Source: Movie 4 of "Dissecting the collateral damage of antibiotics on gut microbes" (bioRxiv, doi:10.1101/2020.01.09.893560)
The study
The authors measure how antibiotics of the major classes act on common human gut bacteria grown without oxygen. They also ask whether macrolides and tetracyclines, classed in textbooks as drugs that stop growth without killing, act that way on these species.

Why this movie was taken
It follows single cells of the gut bacterium Bacteroides uniformis exposed to the macrolide erythromycin at 15 µg/ml, five times the minimal inhibitory concentration. Cells were grown for 3 h at 37°C, then placed on a pad of MGAM growth medium with 1% agarose containing the drug. The slide was sealed to limit oxygen entry and imaged outside the anaerobic chamber. A companion movie (Movie 3) shows the same species without drug. Single panel, phase contrast with a 60x oil objective; no fluorescent marker, bacteria appear dark on grey. The printed clock runs from 00:00 to 05:00 (read as hours:minutes) over 61 frames, so about 5 min apart; time zero is drug addition. Scale bar 5 µm (printed as "uM").

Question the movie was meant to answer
What happens to the growth and appearance of individual B. uniformis cells over time in erythromycin?

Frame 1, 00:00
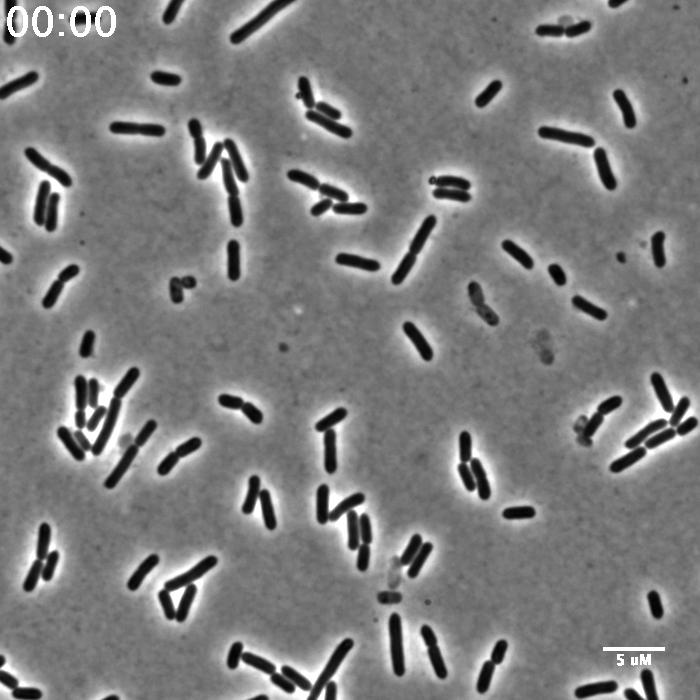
These are cells of *Bacteroides uniformis*, a rod-shaped, Gram-negative gut anaerobe. Each cell has an inner membrane, a thin peptidoglycan wall and an outer membrane around a cytoplasm crowded with ribosomes and protein. That dense cytoplasm makes an intact cell phase-dark, so fading would report lost contents, a failing envelope or both. Normally the rods elongate, constrict at mid-cell and split, which requires a constant supply of new protein. Erythromycin is known to bind the exit tunnel of the large ribosomal subunit and stall synthesis of many proteins. The movie tests whether that merely halts growth, as the textbook label "bacteriostatic" implies, or goes on to destroy cells.

At drug addition most of the population looks intact and recently proliferating: the rods are uniformly dark and smooth-edged, mostly about 2–5 µm long, and many are constricted at mid-cell or lie end to end as probable sisters. A few cells are already grey, patchy or nearly transparent ghosts, including one beside a pair of intact rods. This damage probably predates the drug, so it sets the baseline for later losses. One frame cannot show whether the dark cells are growing or viable, and oxygen leaking into the sealed slide could also harm them, making the drug-free movie an essential comparison.

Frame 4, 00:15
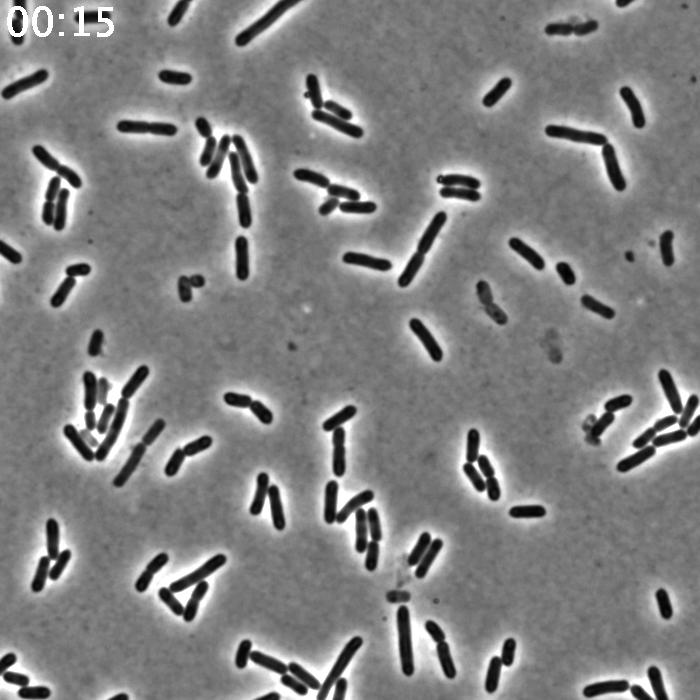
The cells have not stopped growing: most intact rods are about a tenth longer after 15 minutes, and several have moved on through division. Some rods that were smooth at drug addition now have a clear mid-cell constriction, and others now appear as two sisters end to end. Partial inhibition is one likely reason, since erythromycin must cross the outer membrane before it can stall ribosomes. Wall enzymes and division proteins made earlier could also carry on for a while. Finishing a division therefore does not show that protein synthesis is still normal.

A minority is already deteriorating. In the crowded cluster, two short rods fade to pale grey, while the long neighbouring pair dims more gradually and keeps its shape. These cells are probably losing cytoplasmic contents through a leaky envelope. Because ghosts or debris already lay beside them, earlier damage or oxygen could explain this as well as the drug.

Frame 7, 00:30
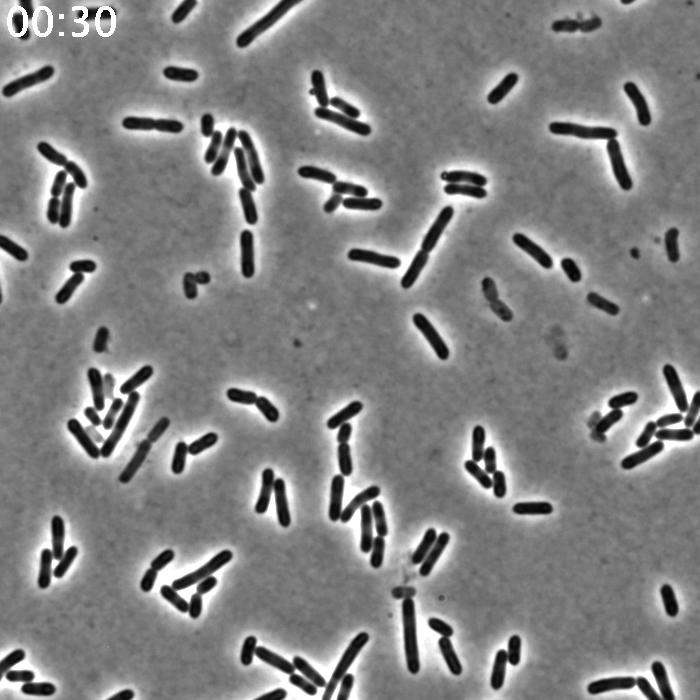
The population is still growing half an hour into erythromycin: most intact rods have lengthened by roughly another 5–10%, with no abrupt arrest. Several cells have also finished separating. Sisters that were joined in a straight line, including the short and longer pair in the central chain, have deepened the cleft between them and now pivot at an angle. The septal wall has probably been split, so continued elongation can push the new poles apart. This could still run on existing proteins, but sustained lengthening suggests that at least some synthesis continues, perhaps because drug accumulation or ribosome blockade is incomplete.

Deterioration is slow and confined to a minority. The dim sister pair beside the crowded cluster fades further without bursting, and an isolated rod away from debris turns greyer. Gradual leakage through a failing envelope fits better than sudden rupture. Neighbouring cells stay dark and grow, so susceptibility varies between cells, though oxygen or earlier injury could still be responsible.

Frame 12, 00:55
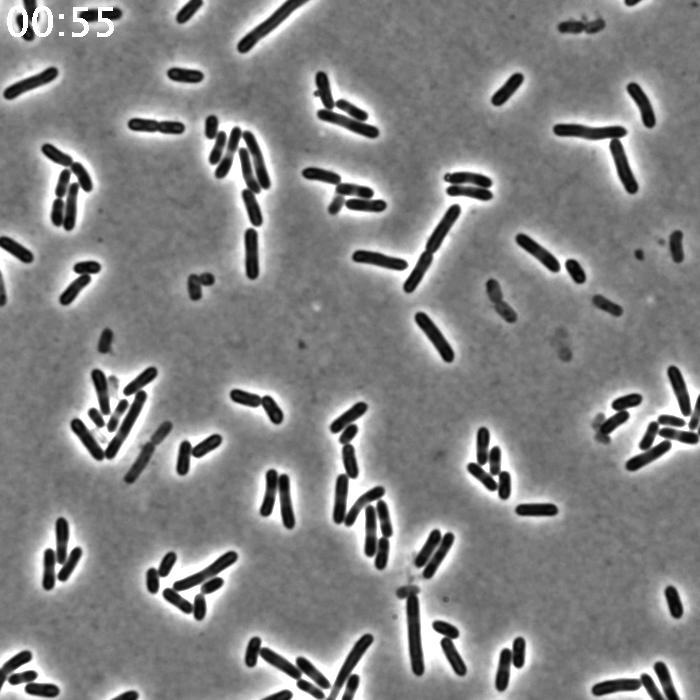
Growth is slowing but has not stopped. Intact isolated rods gain only about 5–10% in length over these 25 minutes, compared with about a tenth in the first 15. This gradual decline fits erythromycin progressively limiting protein supply while some synthesis, or existing wall-building machinery, still supports elongation. Waning pad conditions or oxygen could also contribute. Divisions already under way continue to resolve: one sister pair now has a clear gap between its cells, and the short cell in the central chain has pivoted further from its neighbour.

Many still-dark rods now look less uniform inside, with paler zones between dense poles. In *E. coli*, blocking translation compacts the nucleoid, so cytoplasmic reorganisation is possible here, though a small focus change could mimic it.

Losses remain few. The pale remnants in the crowded cluster fade almost into the background, while the dim sister pair keeps its outline, again favouring slow leakage over bursting.

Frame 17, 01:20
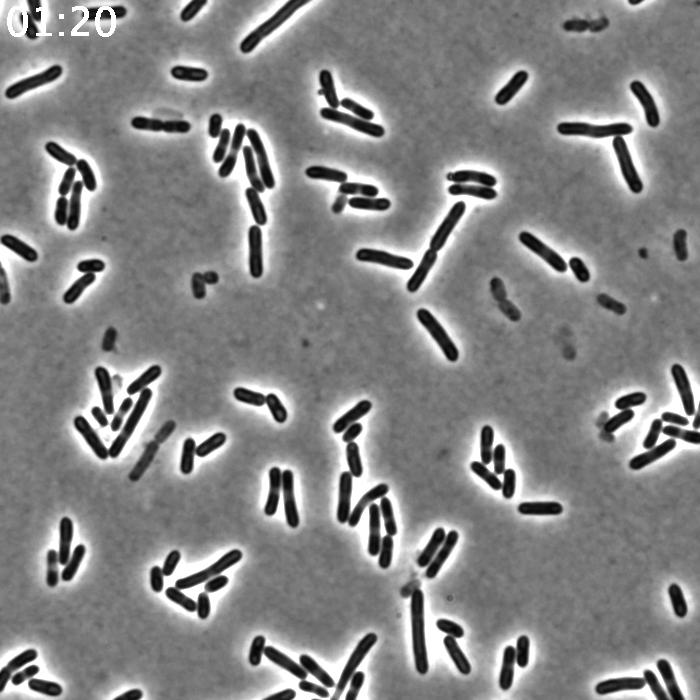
Growth is now close to arrest: most isolated intact rods lengthen by only about 1–5% in these 25 minutes, and no new separation is clear, although one long rod near a short neighbour still gains about 8%. Continued ribosome blockade is probably starving the cells of the proteins needed for elongation and division, although oxygen could slow them too.

The next phase is starting inside individual cells. One member of the small trio, dark at 00:55, has a pale centre between darker poles by 01:10. The joined sister pair in the open fails more abruptly. It keeps a bright halo through 01:15, and at 01:20 the halo has dropped, pale bands cross both cells and a thin-edged, dome-like arc stands along one flank. All three arrive within five minutes, which suggests that the envelope was breached and pushed out a blister of membrane while cell contents escaped. Immediate neighbours keep their halos, so focus alone cannot explain it.

Both cells keep their rod outlines, so any breach was local rather than a general disintegration of the wall. The older dim pair persists almost unchanged, and most cells remain dense: stalled, but not visibly dying.

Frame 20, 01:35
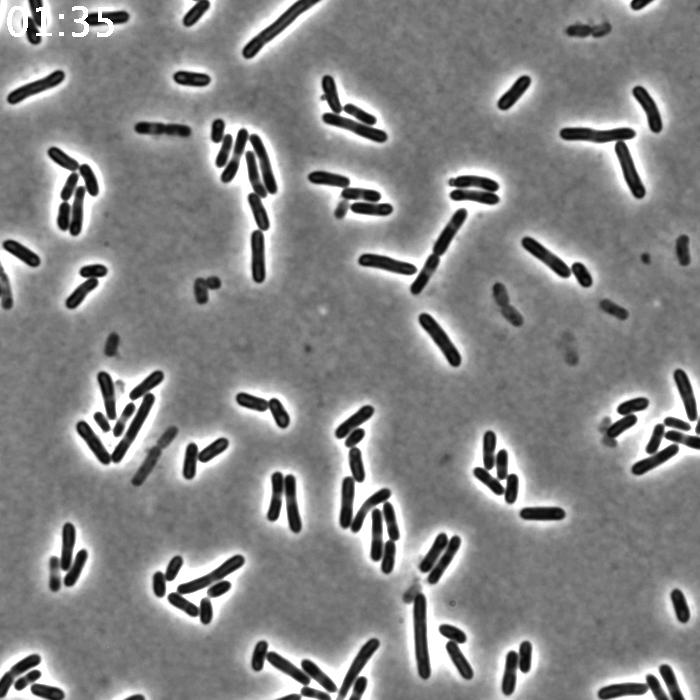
Elongation has slowed to a crawl: isolated intact rods gain no more than about 2% over these 15 minutes, and no sister pair newly separates. This fits erythromycin having nearly exhausted the supply of new envelope and division proteins, with oxygen still a possible contributor.

Internal collapse continues without growth and reaches more cells. The lower rod of the long end-to-end pair is still uniform at 01:30, and by 01:35 it has a distinct pale zone between dark segments and a weaker halo, while its sister changes less. So sudden a change fits a lost membrane barrier and contracting cytoplasm better than nucleoid rearrangement, which in *E. coli* follows translation block within minutes (PMC4488752), though phase contrast cannot prove it.

The arc beside the open sister pair is gone by 01:25, so it was brief, as expected of a blister that burst, collapsed or detached. The pair is left with a weak halo, a clear pale gap in one cell and about 5% less length. It keeps dark segments, so it has not emptied completely, but it looks permeabilised and no longer stretched by turgor. Most cells remain dense and stalled.

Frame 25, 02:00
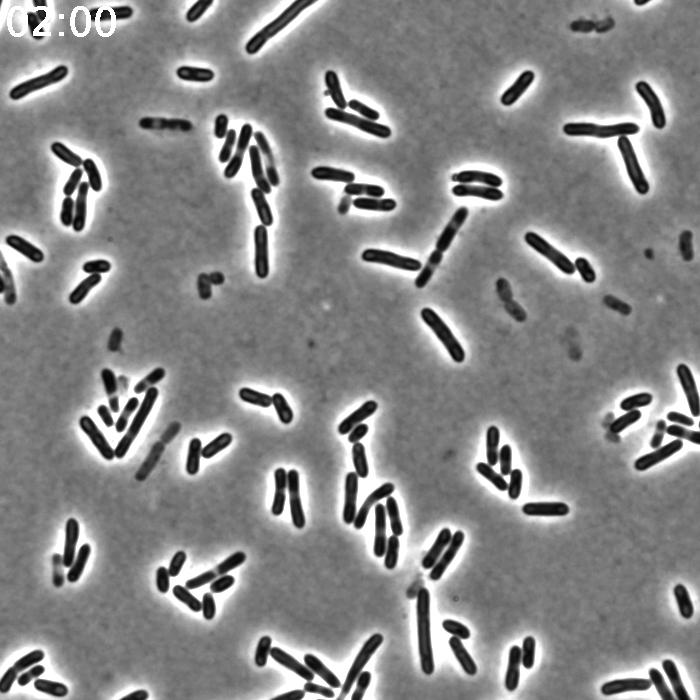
Growth is almost arrested: most isolated intact rods gain no more than about 2% over these 25 minutes, one long rod gains about 4%, and no clear new separations appear. The internal damage, however, is spreading to cells that looked intact. In the small cluster, the long curved rod was almost continuously dark and has had a pale break between two dense segments since 01:45. In the upper chain cluster, one long rod has paled along much of its middle, and two rods in the crowded cluster have become banded.

In the end-to-end pair, the upper sister now has a pale zone too, following the lower one, and the pair has shortened by about 5%. The open pair that failed earlier also shortens. Pale gaps with contraction fit cytoplasm withdrawing and the wall relaxing as water and solutes leak out, better than nucleoid compaction alone, though phase contrast cannot prove it. The rod shapes persist, so the wall still stands without visible bursting.

Onset is staggered, with neighbours in the same cluster still dark. Cells therefore differ in how long they tolerate the stress, whether from blocked translation, oxygen or both. Most remain dense, and whether the banded cells can recover is unknown.

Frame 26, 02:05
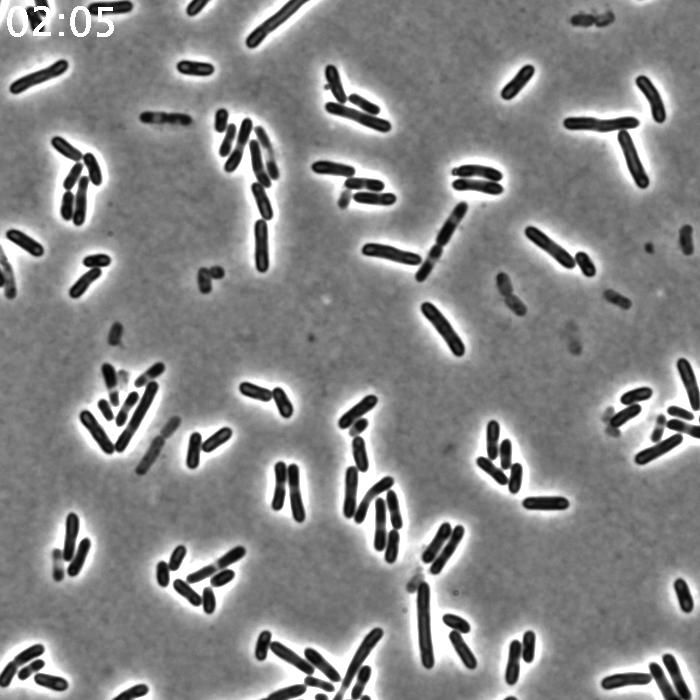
Growth stays arrested, with no measurable elongation or new separation in these five minutes, but one cell deteriorates quickly. The short rod near the top of the central chain, still evenly dark at 02:00, becomes pale at one end by 02:05 while its other end stays dense; the rods touching either end barely change. The membrane barrier has probably failed, with the remaining cytoplasm condensing toward one pole inside an envelope that still stands, although a brief rupture between frames cannot be excluded. This loss is faster than the gradual dimming seen earlier, and because the neighbours share its surroundings, cells evidently differ in when they fail.

The banded end-to-end pair keeps its pale gaps in the same places. Cytoplasmic withdrawal can therefore pause at a partial stage instead of running straight to emptying. The small bleb-like knob at the pole of one of the two parallel rods also persists without growing. Most of the population remains dense, and the drug's share of this damage is still unseparated from oxygen's.

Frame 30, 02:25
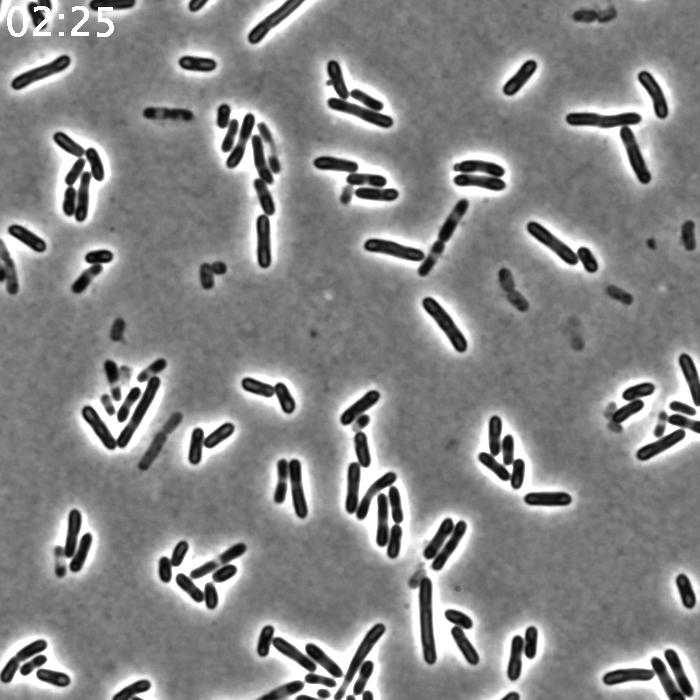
Growth remains arrested in most cells, with isolated rods nearly keeping their lengths and no new separations, while envelope failure claims a few more cells. The small rod in the crowded cluster, still dark at 02:05, is now a patchy grey remnant with its short outline intact, beside long rods that stay dense. It has probably leaked cytoplasm through permeabilised membranes while its wall still stands.

Other cells are entering or deepening the banded stage. The lower rod of the small isolated pair has had a pale zone between dark segments since 02:15, but its partner barely changes, and a short rod in the upper chain pales at one end. Cytoplasm is probably withdrawing locally as these cells lose solutes and water.

The banded end-to-end pair keeps its gaps in place but goes on contracting, by about 5% since 02:00, and the polar knob on the parallel rod does not enlarge. Partial withdrawal can therefore persist without emptying the cell, while the wall keeps relaxing after turgor is lost. Most cells remain dense; this shows arrest, not survival, and oxygen remains a possible contributor.

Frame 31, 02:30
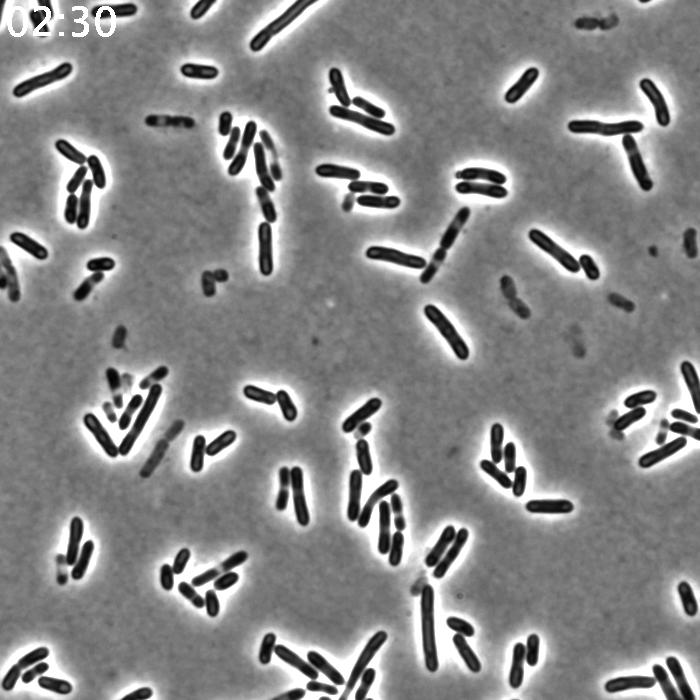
Growth remains arrested, with no measurable elongation or new separation in five minutes, and most cells stay dense. The uniform sideways drift of the whole field is stage or pad movement, not cell motion.

Cytoplasmic collapse strikes more than one cell within this single interval. In the central chain cluster, a rod on the outer side, still mostly dark at 02:25, now has a clear pale gap between dense segments, while the rods beside it hold their density. In the small cluster, a lower rod near the already broken long one develops a pale zone too. Both have probably lost their membrane barrier, with cytoplasm drawing back inside a wall that still keeps the rod shape. Such changes within five minutes, in cells of separate clusters, look like sudden individual failures rather than gradual fading. The upper of the two parallel rods keeps a faint pale zone near its middle without further change.

The banded end-to-end pair keeps its gaps, the polar knob does not enlarge, and the older ghosts persist as grey rods. Emptied envelopes therefore do not quickly disintegrate. Failure remains staggered from cell to cell, whether driven by blocked translation, oxygen or both.

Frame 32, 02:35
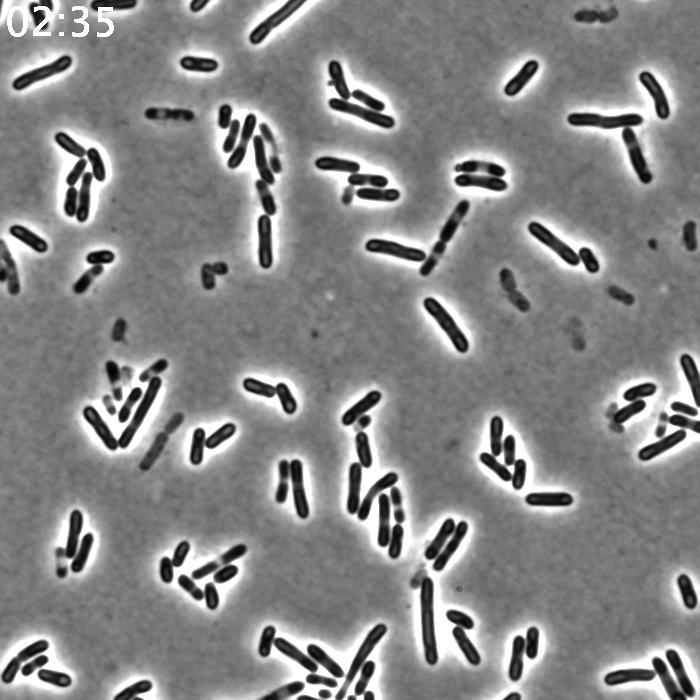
Growth stays arrested, and one more cell abruptly enters the banded stage. The upper of the two parallel rods had only a faint paling at 02:30, but now has a wide pale gap near its middle, between dense segments, and its bright halo weakens. The lower rod, almost touching it, stays dense, so the earlier paling was probably real onset rather than focus. The dense cytoplasm has probably pulled away from part of the envelope as the membrane lost its barrier and the cell lost turgor and solutes. Its dense body is only about 3% shorter, so the wall still stands and has barely begun to relax.

This is the same rod that carries the polar knob, which persists without enlarging. The knob may mark an envelope that was already weakened, although the gap opens away from it and one cell cannot establish a link.

The older banded end-to-end pair keeps the same pattern of gaps, so cytoplasmic withdrawal can start within minutes and then stall. Most other cells remain dense, and oxygen is still a possible contributor.

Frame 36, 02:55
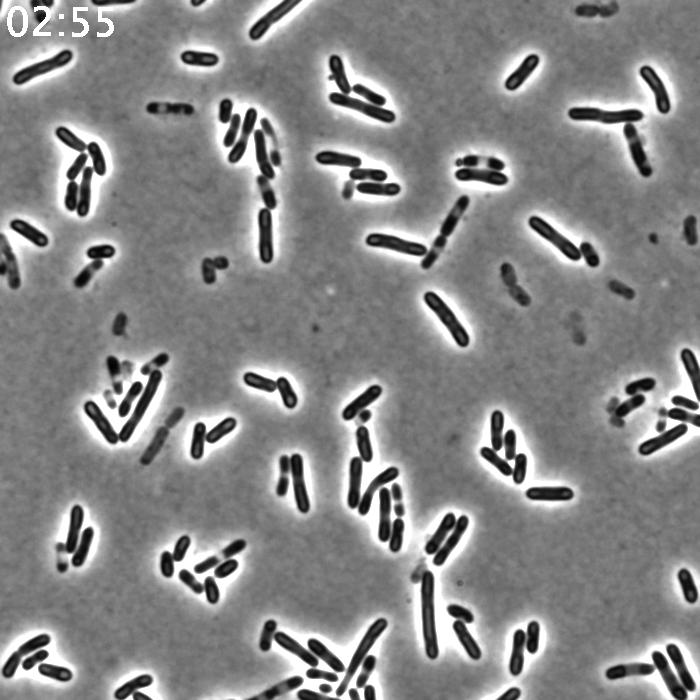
Growth remains arrested, with isolated rods keeping their lengths, while cytoplasmic withdrawal deepens in damaged cells and begins in new ones. In the upper of the two parallel rods, the gap that opened by 02:35 becomes clearer and flanked by sharply defined, very dark segments, and the dense body has shortened by nearly a tenth in 20 minutes. Its neighbour stays dense. The remaining cytoplasm is therefore probably condensing into plugs as water and solutes leave, while the wall relaxes without its turgor, rather than simply leaking out and fading evenly. The polar knob does not swell; the pole beside it draws back.

The long rod in the small cluster also develops a cleaner break. The short cell at the end of a long, intact isolated rod turns partly grey toward that neighbour and loses some of its halo. A rod in the lower-right group gains a pale zone, and the short cell capping a long rod in the bottom group pales between two dark poles. These look like new membrane failures.

The banded end-to-end pair keeps its gaps, so progression rates differ between cells. Damage continues after elongation stops, which pure growth arrest does not explain, although oxygen remains a possible cause.

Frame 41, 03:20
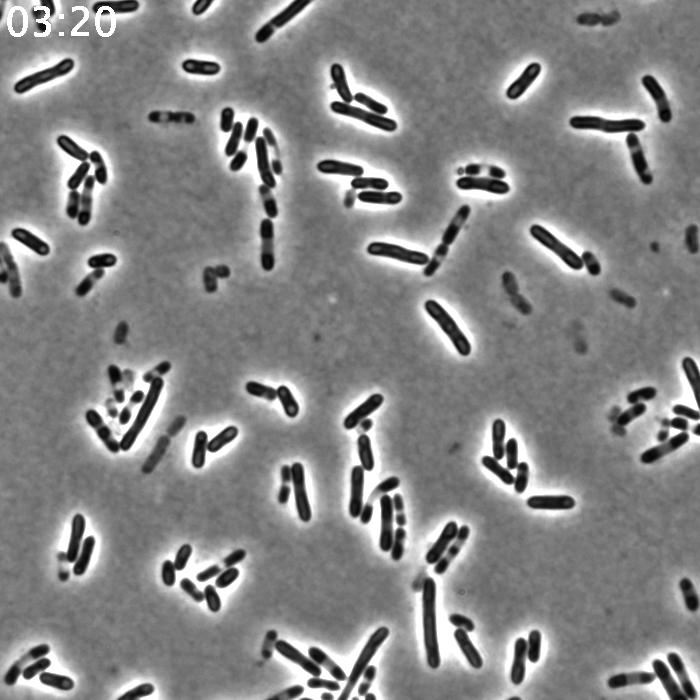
Growth remains arrested, but cytoplasmic collapse is now spreading faster, with more rods entering the banded stage than in any earlier interval. The long rod at the lower end of the upper chain, evenly dark at 02:55, gains a pale zone within 5–10 minutes and then largely holds that pattern. One of two side-by-side rods above the longest isolated cell bands later, while its partner stays dense. A tilted rod in the upper chain, the curved rod in the central cluster, the small rod in the crowded cluster and several rods of the left-hand group now each show dense segments separated by a pale gap. These segments are not daughters, because they sit within the original cell length.

The abrupt onset followed by a stall suggests that the membrane barrier fails and cytoplasm condenses into plugs, while the wall still stands. The short cell capping a long rod in the bottom group, already paling at 02:55, fades further between two dark poles, and by 03:05 a small grey blob lies beyond one pole. It may be membrane or cytoplasm that escaped through a local breach.

Several isolated rods remain dense and unchanged. Delayed, staggered damage looks more like progressive death than simple stasis, but regrowth was not tested and oxygen could still contribute.

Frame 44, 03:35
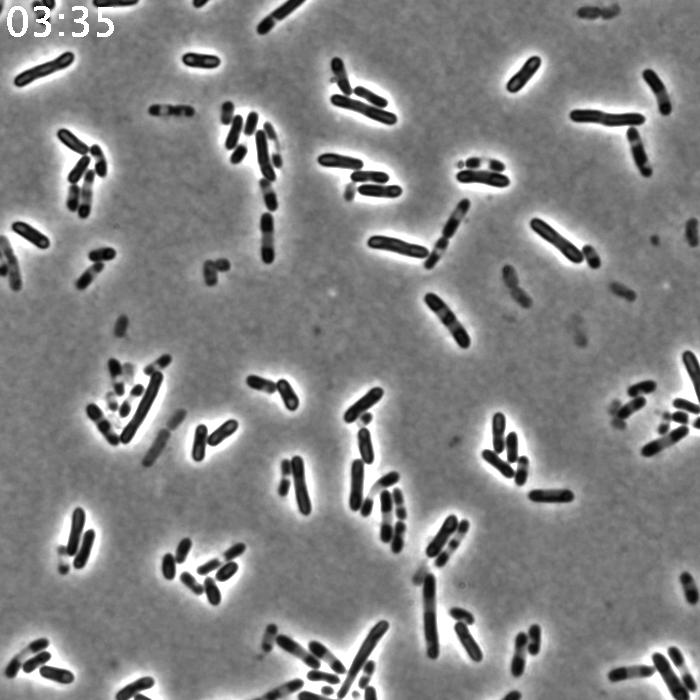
Cytoplasmic collapse now reaches the robust isolated rods. The rod lying alone near the centre was almost evenly dense at 03:20, blurs into faint bands by 03:25, and by 03:30 has distinct pale gaps around a dense middle segment, a pattern it keeps at 03:35. The long upright rod near the bottom, dense at 03:20, also shows a pale gap by 03:35, and the isolated level rod pales along one side. The central rod's halo weakens, and it shortens by only about 1–2%, so this is not division. The membrane has probably lost its barrier function, letting solutes and water escape while the remaining cytoplasm condenses inside a standing wall. With no neighbour touching it, the cell needs no contact with a dying one to fail.

In the small isolated pair, the upper rod now turns patchy after its lower sister, and one member of the parallel lower-right pair also gains a pale zone. Growth remains arrested. The stable gaps in older banded cells again suggest fast onset followed by a stall. Several rods are still dense, and oxygen remains an alternative cause.

